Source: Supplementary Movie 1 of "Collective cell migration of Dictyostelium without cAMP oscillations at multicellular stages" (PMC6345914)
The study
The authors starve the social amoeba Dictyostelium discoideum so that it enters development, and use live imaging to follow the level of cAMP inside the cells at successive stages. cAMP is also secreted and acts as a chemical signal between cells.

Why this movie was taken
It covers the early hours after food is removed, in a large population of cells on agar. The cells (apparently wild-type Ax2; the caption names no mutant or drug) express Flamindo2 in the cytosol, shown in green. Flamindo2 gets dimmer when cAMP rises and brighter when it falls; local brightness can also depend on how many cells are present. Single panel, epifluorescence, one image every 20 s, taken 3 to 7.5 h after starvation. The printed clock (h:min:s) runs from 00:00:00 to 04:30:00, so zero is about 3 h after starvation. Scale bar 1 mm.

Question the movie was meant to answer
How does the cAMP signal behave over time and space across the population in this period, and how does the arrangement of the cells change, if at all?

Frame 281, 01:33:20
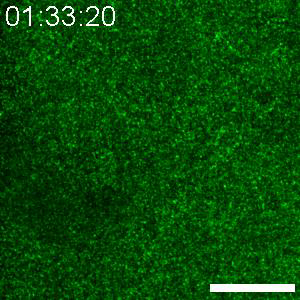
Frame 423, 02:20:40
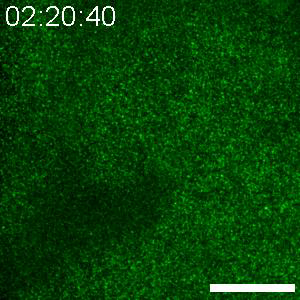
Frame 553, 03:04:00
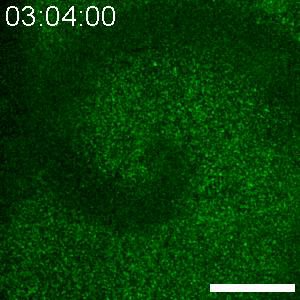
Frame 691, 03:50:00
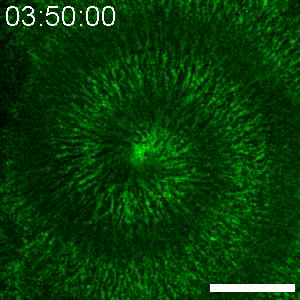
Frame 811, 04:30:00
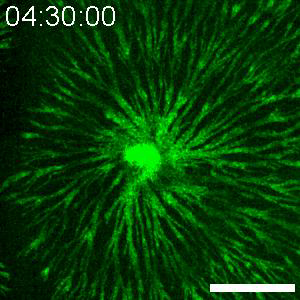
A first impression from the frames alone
Cells seem to crowd around the rotation centre, starting on one side, and leave a small dim gap that closes late. In the frames, the kymograph through the centre shows a bright pulsing track starting near frame 570, and a compact bright focus lies there at frame 602. A second bright track sits on the other side of a dim zone. The two tracks converge and fuse only after about frame 740. The central mass is comma- or U-shaped at frames 691 to 718, has a dark notch or hole at frame 741, and has a small dark spot at frame 764. The notes describe a weakly pulsing core and then one mass, but not an off-centre or ring-like start. It is known that aggregates can form loops and that a spiral can circle a poorly excited core. Two inferred readings are open: cells are guided to the rim of the tip's path and leave a real cell-poor hole, or packed cells at the core hold higher or unsynchronised cAMP and dim Flamindo2 there. A track beginning on one side might also mean the tip drifts toward an initial clump.

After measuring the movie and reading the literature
Cells ring a spiral's centre, then fill it
In the one spiral filmed, the pivot of the rotating cAMP wave stays dim inside a bright ring for 18 rotations in a row and then fills in, probably because cells gather around the pivot before they gather on it, as a later study has already described.

What cannot be shown comes first. This is one spiral in one movie, no cell was counted, and no cAMP-insensitive marker was imaged. Flamindo2 darkens with cAMP, so a dim core could mean few cells or much cAMP. 

The dim core itself is real. Averaged over each single rotation and centred on the separately computed phase singularity, it is 17-32% darker than its surroundings in 18 of 18 consecutive rotations starting f486 to f719, and darker than all eight sectors around it in 15 of them. Random places match all eight sectors in 8-15% of trials. The depth is in the lowest 5% of random places in 12 of the 18; six do not reach that level. The core was not reliably dim in the three rotations before, and it fills from about f729, partly clipped at the very end. A bright ring appears around f553 at about 130 um and contracts to 50-70 um by f721, while the period falls from 5.0 to 3.3 min. 

The first reader's account needs two corrections. The dim core precedes f568. And the start is not one-sided: the f602 focus and later U and comma shapes are wave phases that repeat each turn. 

Is the core short of cells? Texture gives an indirect answer. At equal brightness, dense cells dimmed by cAMP look smooth and sparse bright cells look grainy. The core resembles sparse cells in 9 of 11 testable rotations and dimmed dense cells in 2. An earlier version also placed it with sparse patches at f505-565 but beyond both classes at f565-613, and pattern persistence was intermediate. Core brightness lies near the ring's high-cAMP level, which either reading allows. I put a cell-poor hole at about 75% and steadily high cAMP at about 15%. Pinning to a chance sparse patch is not excluded. How the ring forms was not tested. 

No other opened movie offers a comparable core (0 of 4). The source paper does not describe the ring; Fig. 1a ends after closure, and Fig. 2 and Supplementary Fig. 1 do not show it. 

PMC10027319 already reports the event with single-cell data and a model: cells collect on the tip's circular path from inside and outside, form a ring, and the ring contracts and collapses. This movie is an earlier unreported example and adds nothing established.

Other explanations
1. Normal cell density with steadily high cAMP (about 15%). For: core near trough level, 2 of 11 rotations with trough-like texture. Against: 9 of 11 sparse-like; the core fills while a singularity is still found (to about f769), although the singularity is less certain in the clipped mound. 
2. Mixing of wave phases by blur or averaging (under 5%): would give the cycle mean, but the core is 17-32% below its ring. 
3. Clipping, dust or fixed dark spot (under 5%): almost no clipping before f721; the feature appears, shrinks and disappears. 
4. Tip pinned to a chance sparse patch (about 15%, can coexist with the main explanation): the place was mildly dim at f313-337 but had refilled by f385-409. Not excluded. 
5. Tip drifting to a one-sided initial clump: not supported; no such clump in the averages and the singularity stays at the hole.

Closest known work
PMC10027319 (eLife 2023), opened. Same: Flamindo2 aggregates, spiral singularity, cells forming a ring on the tip's circular path, ring and path contracting (path radius about 100 to 20 um, period 5.5 to 3.5 min), ring collapse, then few cells at the centre. It measured single cells in 3 datasets and reproduced the ring in a model. Differs: wider field here, no cell marker. Left as new: nothing established; only an earlier, unreported example. PMC6478855, opened by passages: single and multi-armed spirals in aggregates; no ring in those passages. PMC6408547, PMC4938087: search results only, not opened.

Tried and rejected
Single-frame U and comma shapes: wave phases. One-sided start: absent in averages. Onset at f397-445: not singularity-centred in 3 of 3 rotations then, so withdrawn. Free search for the darkest point: not above chance before f541. Unsorted texture comparison: undecided. Ring at 190 um at f505, an early reading of the profile: it is a plateau. Movies 2, 4, 6, 9 as replicates: not comparable.

